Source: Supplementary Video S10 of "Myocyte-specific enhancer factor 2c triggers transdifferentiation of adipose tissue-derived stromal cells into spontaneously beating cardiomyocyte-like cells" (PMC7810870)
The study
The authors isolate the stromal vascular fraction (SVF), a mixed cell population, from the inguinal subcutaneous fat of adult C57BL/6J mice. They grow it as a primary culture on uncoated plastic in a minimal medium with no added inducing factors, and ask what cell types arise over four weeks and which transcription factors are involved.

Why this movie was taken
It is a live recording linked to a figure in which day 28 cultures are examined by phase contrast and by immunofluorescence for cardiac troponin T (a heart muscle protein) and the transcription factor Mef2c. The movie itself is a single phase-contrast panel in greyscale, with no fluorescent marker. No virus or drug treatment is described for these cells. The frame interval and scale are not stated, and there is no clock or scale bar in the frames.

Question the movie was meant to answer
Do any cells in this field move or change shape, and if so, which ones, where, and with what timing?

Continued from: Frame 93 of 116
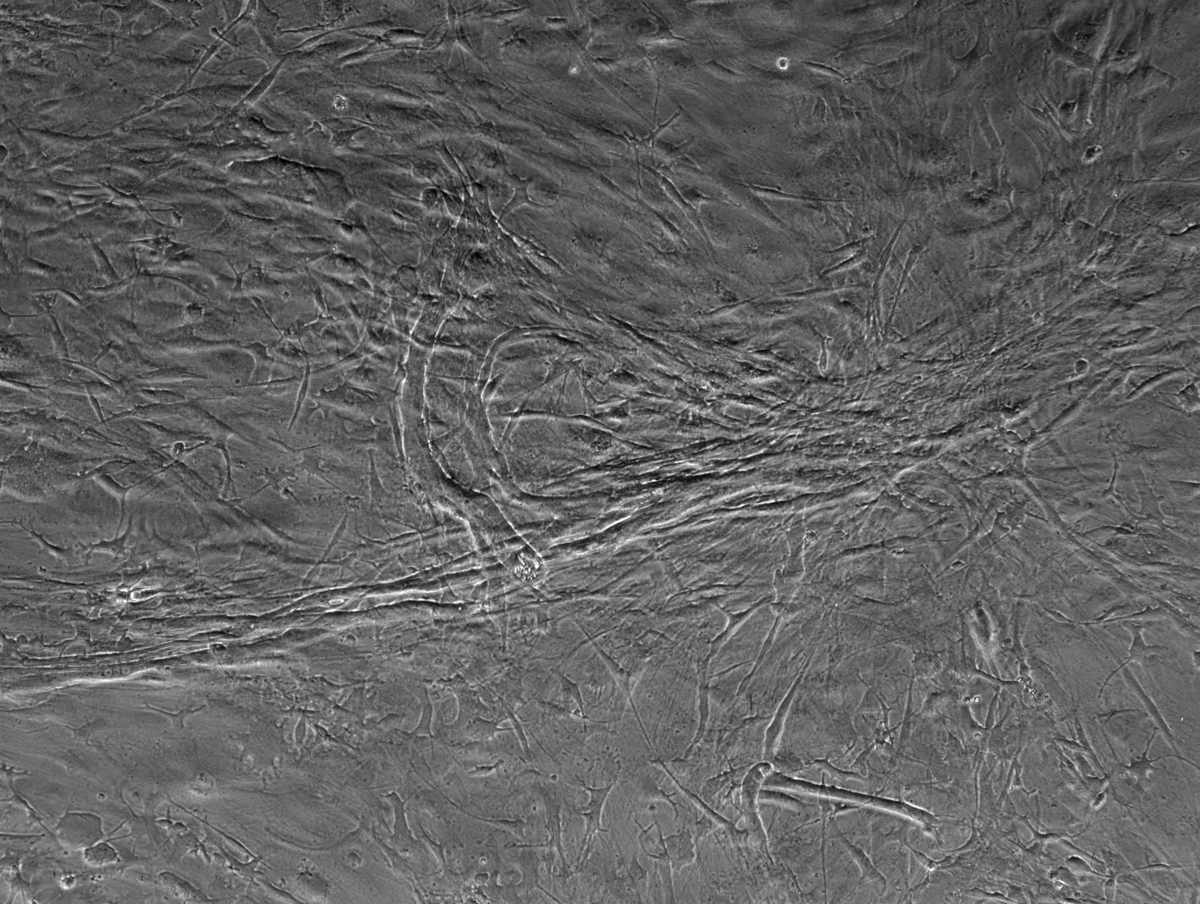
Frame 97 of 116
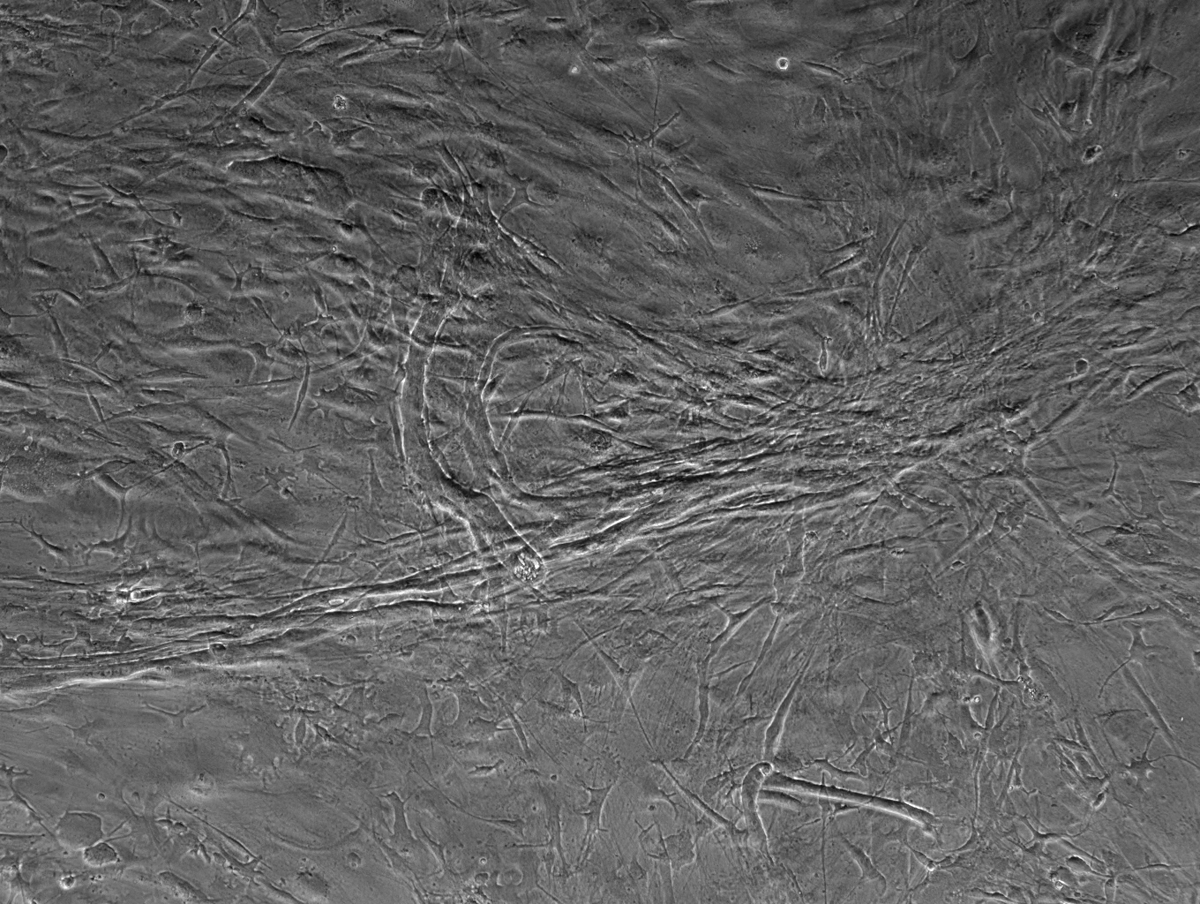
The outer curved tube stays at rest from frame 93 to 97, while the slender element below the cord relaxes and fires again. That element slips back through frame 94, rests in frames 95 and 96, and is pulled toward the cord in frame 97. The cord strands beside it move toward it, but the strands further along, the bright cell cluster beside them and the branched stromal cells nearby hold their shape, so contraction remains limited to the same two places.

The tube has now been quiet for about ten frames since recovering, well short of any earlier gap between onsets. If it is muscle-like, its calcium is probably low and its membrane not yet back at threshold. An onset near frame 103 or 104 would extend the shortening of its gaps, whereas one at 106 to 111 would suggest simple variation around a loose rhythm. Neither would settle cardiac or skeletal identity.

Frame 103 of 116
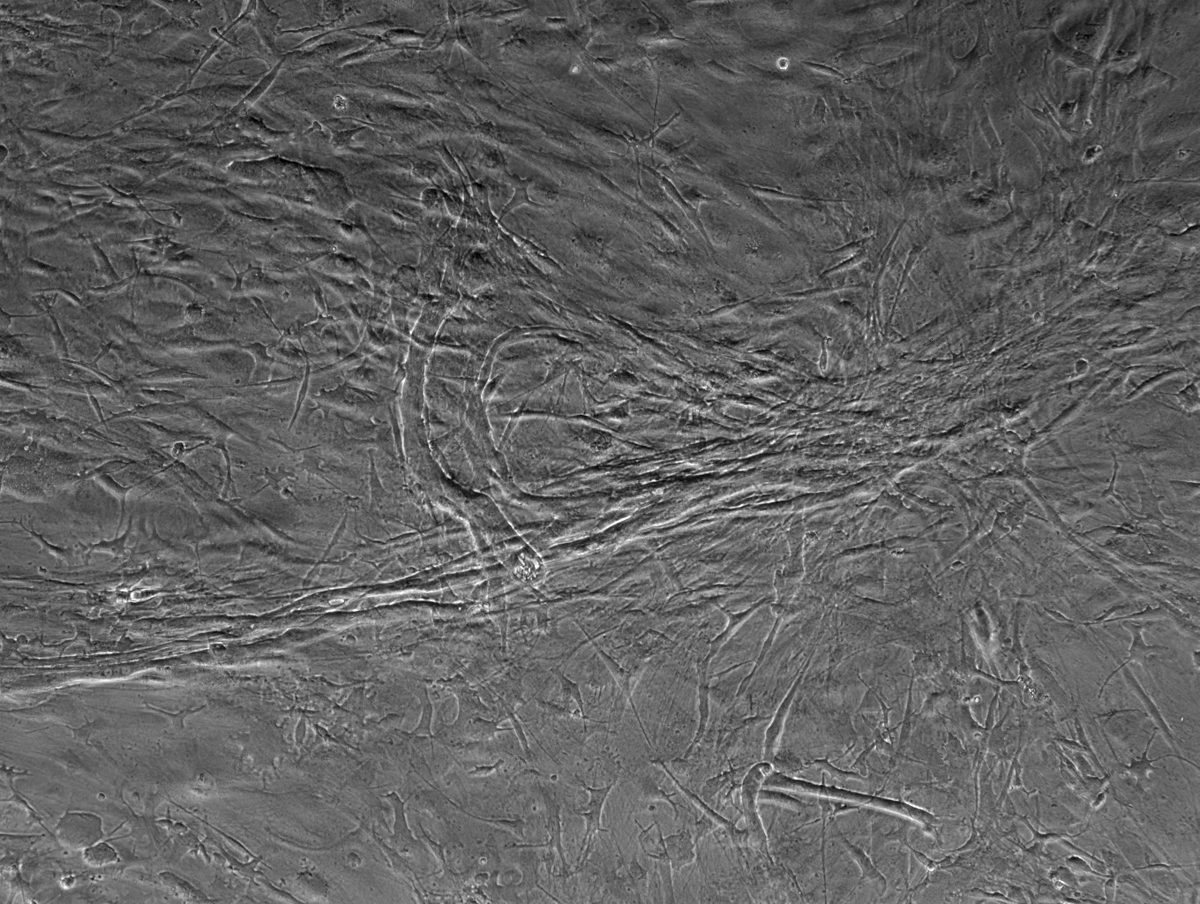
The outer curved tube stays at rest from frame 97 to 103, while the slender element below the cord relaxes and then makes one more brief pull, in frame 100. It is back near rest in frame 101. The tube keeps its arc in every frame, and the distant cord, the bright cell cluster and the stout, branched element hold their shape.

The tube has now gone 17 frames since its last onset. An onset at frame 103, which a steady shortening of the gaps would have allowed, has not appeared. That slightly weakens the idea that the tube reaches threshold sooner each time, although frame 104 is still open, and leaves loose variation around 20 to 25 frames as the simpler reading. The slender element has meanwhile fired four times, at gaps of two to four frames, so its pacing changes without changing the tube's. The pause cannot tell a cardiac-like cell from a spontaneously active myotube.

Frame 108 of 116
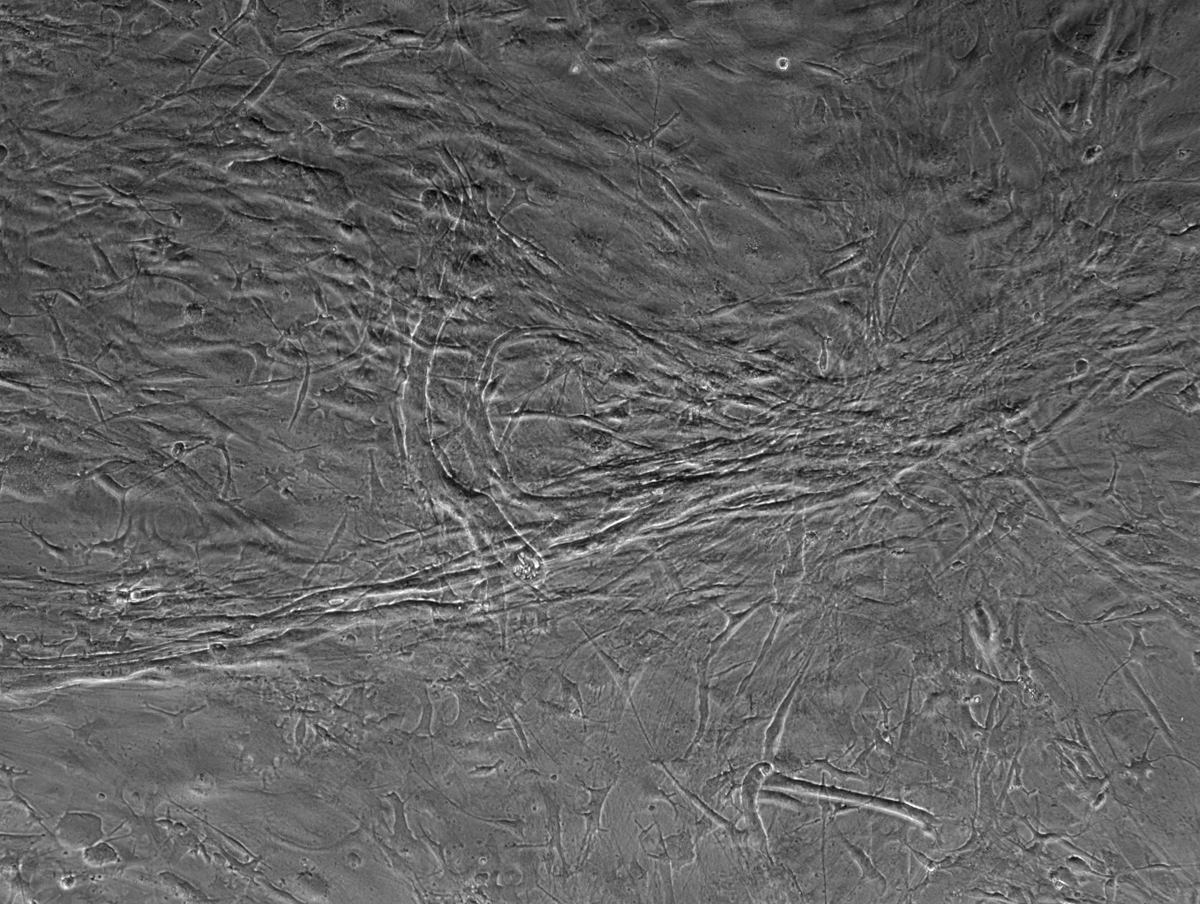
The outer curved tube is activated a fifth time, just as this interval ends. It rests through frame 107, and in frame 108 both walls swing toward the inside of the bend, the inner wall by nearly a tenth of the tube's width, with the ends drawn toward the middle. The granular body and the crossing cord are pulled toward the bend and the inner curved element is weakly dragged.

The slender element below the cord, quiet since frame 101, pulls in this same frame. The two sites have seldom coincided, so this is probably chance, although a shared trigger cannot be ruled out from one match.

The onset falls within the expected window of frames 106 to 111. The tube's gaps are now 25, 23, 20 and 22 frames, which argues against steady acceleration and favours a loose rhythm. If it is muscle-like, its membrane or calcium stores probably recover over a similar time after each activation. Relaxation has not yet been seen, and identity stays open.

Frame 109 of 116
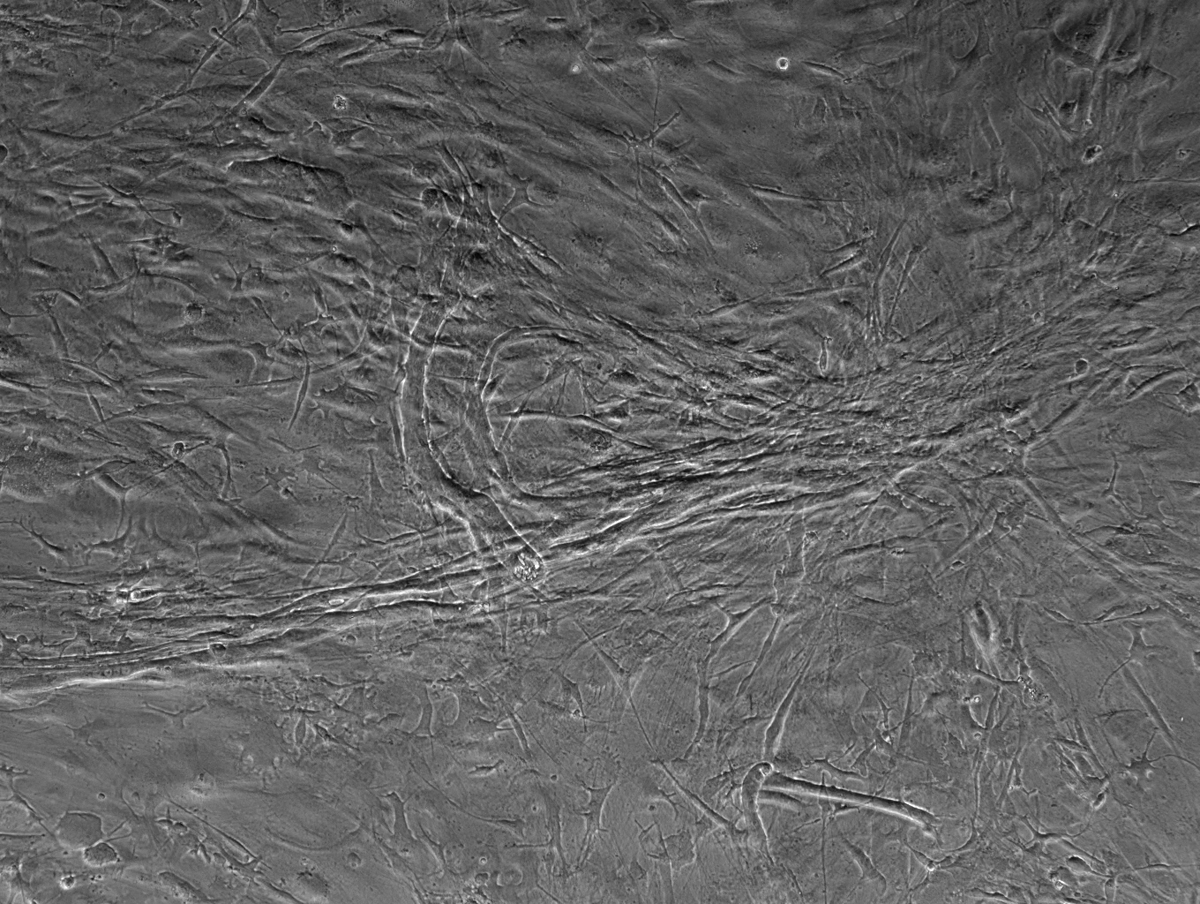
The outer curved tube has already relaxed from its fifth contraction. In frame 109 its walls keep less than a tenth of their displacement, and the granular body and the inner curved element have returned with it. The slender element below the cord has also let go in the same step.

Earlier tube twitches still held half or more of their displacement one frame after their peak, or close to a third after the first, so this recovery is the fastest of the five. A shorter activation with quicker calcium clearance could do this. Both sites relaxing fully in one step also raises the possibility that more time passed between these two frames than usual, in which case the twitch may be no different from the others.

Five pulls with shortening, slight thickening and full recovery make repeated spontaneous contraction of the tube itself the best reading, and make a hidden puller unlikely. Cardiac or skeletal identity remains unresolved.

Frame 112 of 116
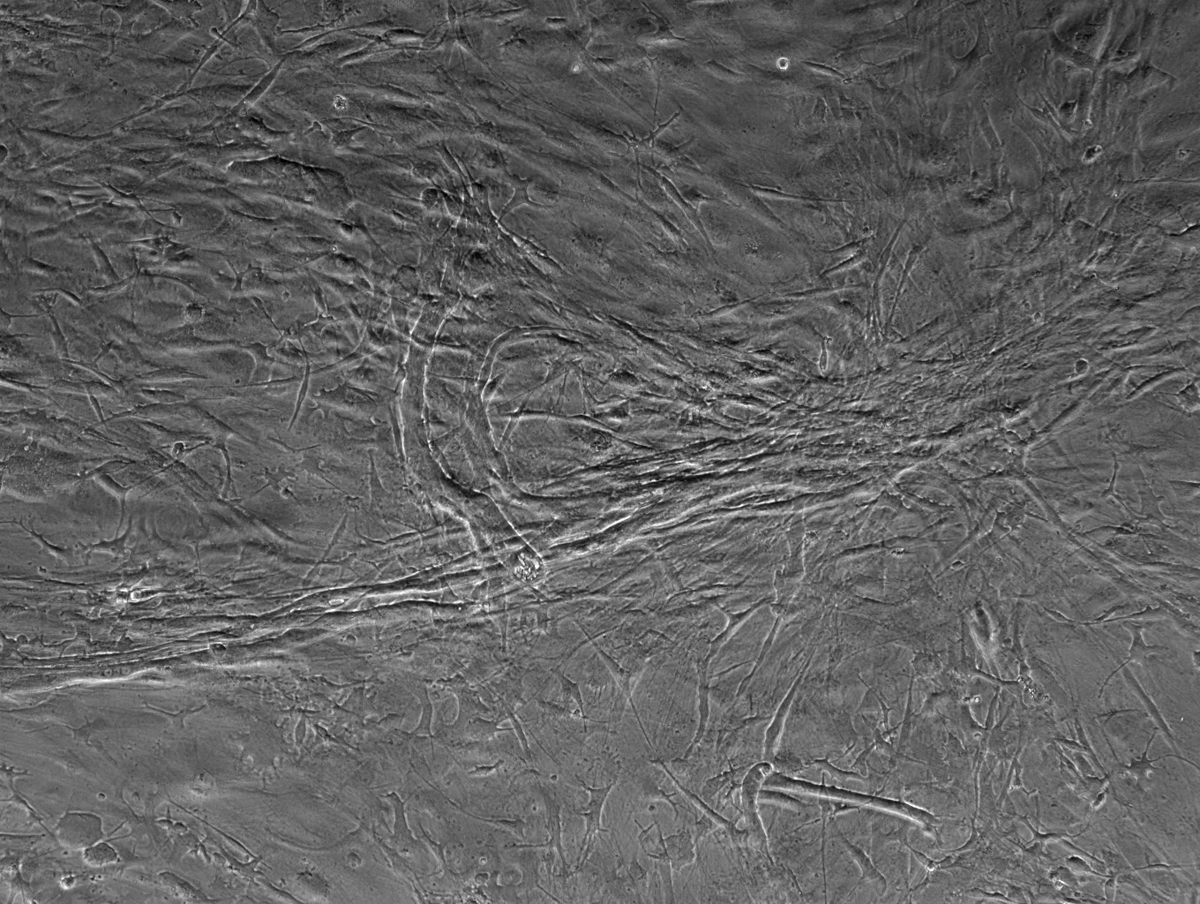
The outer curved tube is back at rest from frame 109 to 112, while the slender element below the cord contracts once more. That element is pulled toward the cord in frame 110, two frames after its last pull, and is back near rest in frame 111; the tube does not respond. The distant cord, the bright cell cluster and the stout, branched element hold their shape.

The tube again shows no after-twitch. If it is muscle-like, calcium has probably been cleared and the cell is some way from threshold. The slender element's separate pull so soon after both sites fired together in frame 108 suggests that the match was coincidence and that each keeps its own pace. Gaps of 20 to 25 frames would put the tube's next onset near frames 128 to 133, after the recording ends, so continued quiet to frame 116 would not count against its loose rhythm.

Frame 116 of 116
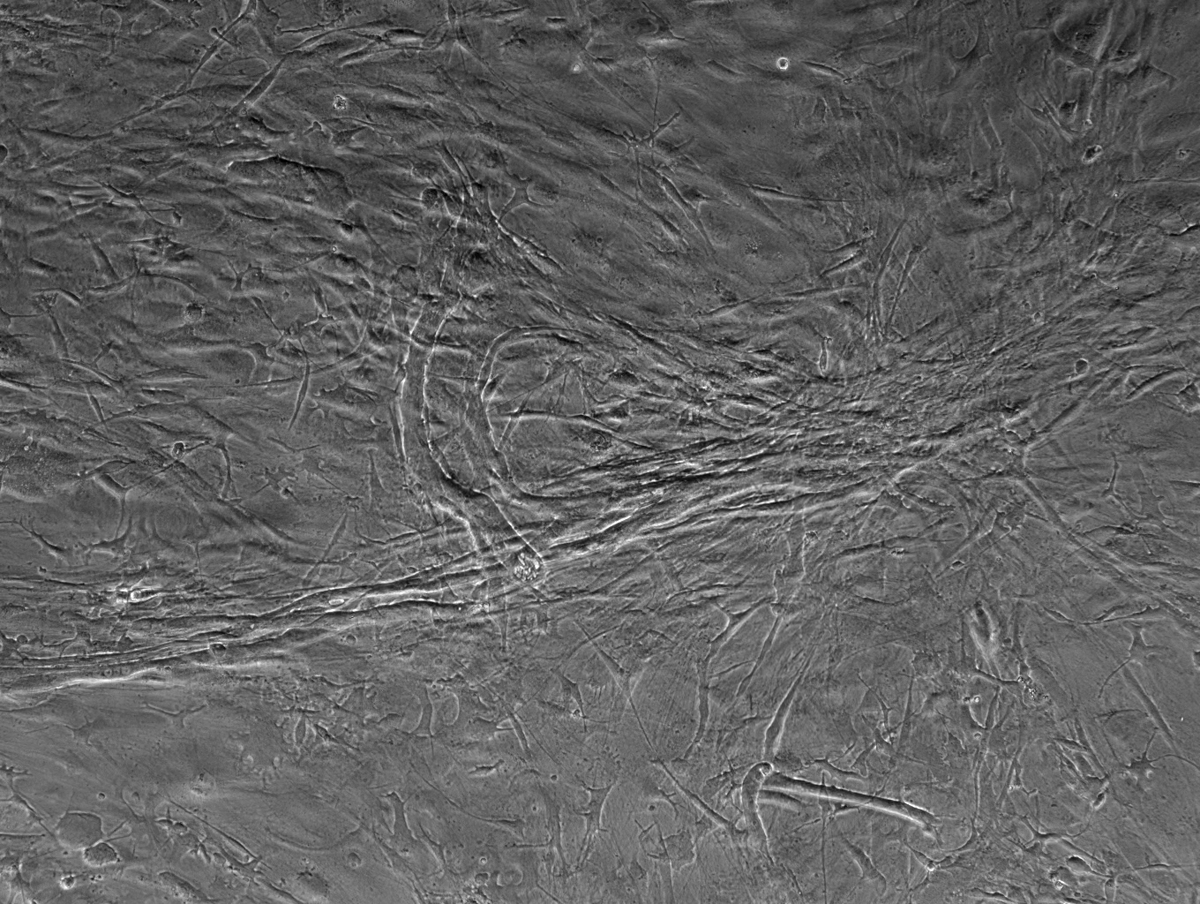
The outer curved tube ends the recording at rest, while the slender element below the cord makes a last pull in frame 115 and is about half relaxed in frame 116. Only eight frames have passed since the tube's fifth onset, so its quiet is expected from gaps of 20 to 25 frames and does not test the rhythm.

Across the movie, two places contract at different paces. The tube shortens and recovers five times, dragging attached neighbours with it. The slender element starts 23 pulls, two to nine frames apart, and most occur while the tube is still. Two independent rhythms fit separately excitable cells, each probably with its own calcium rise, myosin pull and reuptake, and argue against one beat spreading through a coupled sheet. The stout, branched element, though similar in shape to the tube, never contracts visibly. Without a frame interval there is no rate in seconds, and without a marker in these frames, either cell could be cardiac-like or a spontaneously active skeletal myotube.

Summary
Day 28 stromal vascular fraction culture has become a layered sheet of probably stromal cells, crossed by an aligned cord and joined by thick, curved, myotube-like elements. Most cells neither crawl nor contract, but two places do. The outer curved tube contracts at frames 18, 43, 66, 86 and 108, with gaps of 25, 23, 20 and 22 frames. Both walls swing inward, its ends draw together, its mid-arc shortens by roughly 2–4% and it widens slightly. Each pull fades over one to three frames. A slender element just below the cord makes about 23 smaller pulls from frame 5 to 115, two to nine frames apart (median five), mostly while the tube rests.

The likely process, known from muscle generally, is spontaneous depolarisation and calcium release, which lets myosin pull on actin; calcium reuptake and stretched attachments then restore length. None of these molecular steps is visible here.

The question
The movie answers this well for movement. The outer curved tube and the slender element below the cord contract. The granular body, the inner curved element and nearby cord strands move only in step with them, less with distance, as if dragged. The stout, branched element shows no contraction of its own. Shortening with converging ends favours contraction of the tube itself over a hidden puller, crawling or stage drift. The slender element's pulls are tiny, so its exact edges and its long hold at frames 69–72 are less certain. Without a frame interval there is no beating rate, and uneven frame spacing could explain why pulls at both sites come slightly closer together later. The file's caption describes a beating cell co-expressing cardiac troponin T with Mef2c, but no marker is visible here. Embryonic and regenerating skeletal muscle also makes cardiac troponin T (PMC6776629), so movement and this protein alone do not establish cardiac identity.

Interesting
1. Two nearby sites beat at separate paces, although the cord joins them. They may lack gap-junction coupling. I am confident of the independence, unsure of the cause. Calcium imaging of both sites, dye transfer and connexin 43 staining would test this.

2. The tube fires at similar intervals in medium without added inducers. In other mouse fat SVF cultures, thick multinucleated cells beat spontaneously and stop when external calcium is removed (PMC4206990), whereas cultured skeletal myotubes also contract spontaneously (PMC5095645). Five events make the rhythm tentative. Faster, timed recording with calcium removal and with L-type calcium-channel, ryanodine-receptor and HCN blockers would probe the mechanism; staining the same tube for myogenin, skeletal myosin and cardiac troponin I would address identity.

3. The tube recovers its arc each time and tugs the cord it joins. Anchored ends and stretched matrix may store elastic energy, and repeated tension may guide cell alignment. Recovery and tugging are well supported; the link to alignment is speculative. Traction force microscopy, laser cutting of one attachment and long-term culture with blebbistatin would test it.

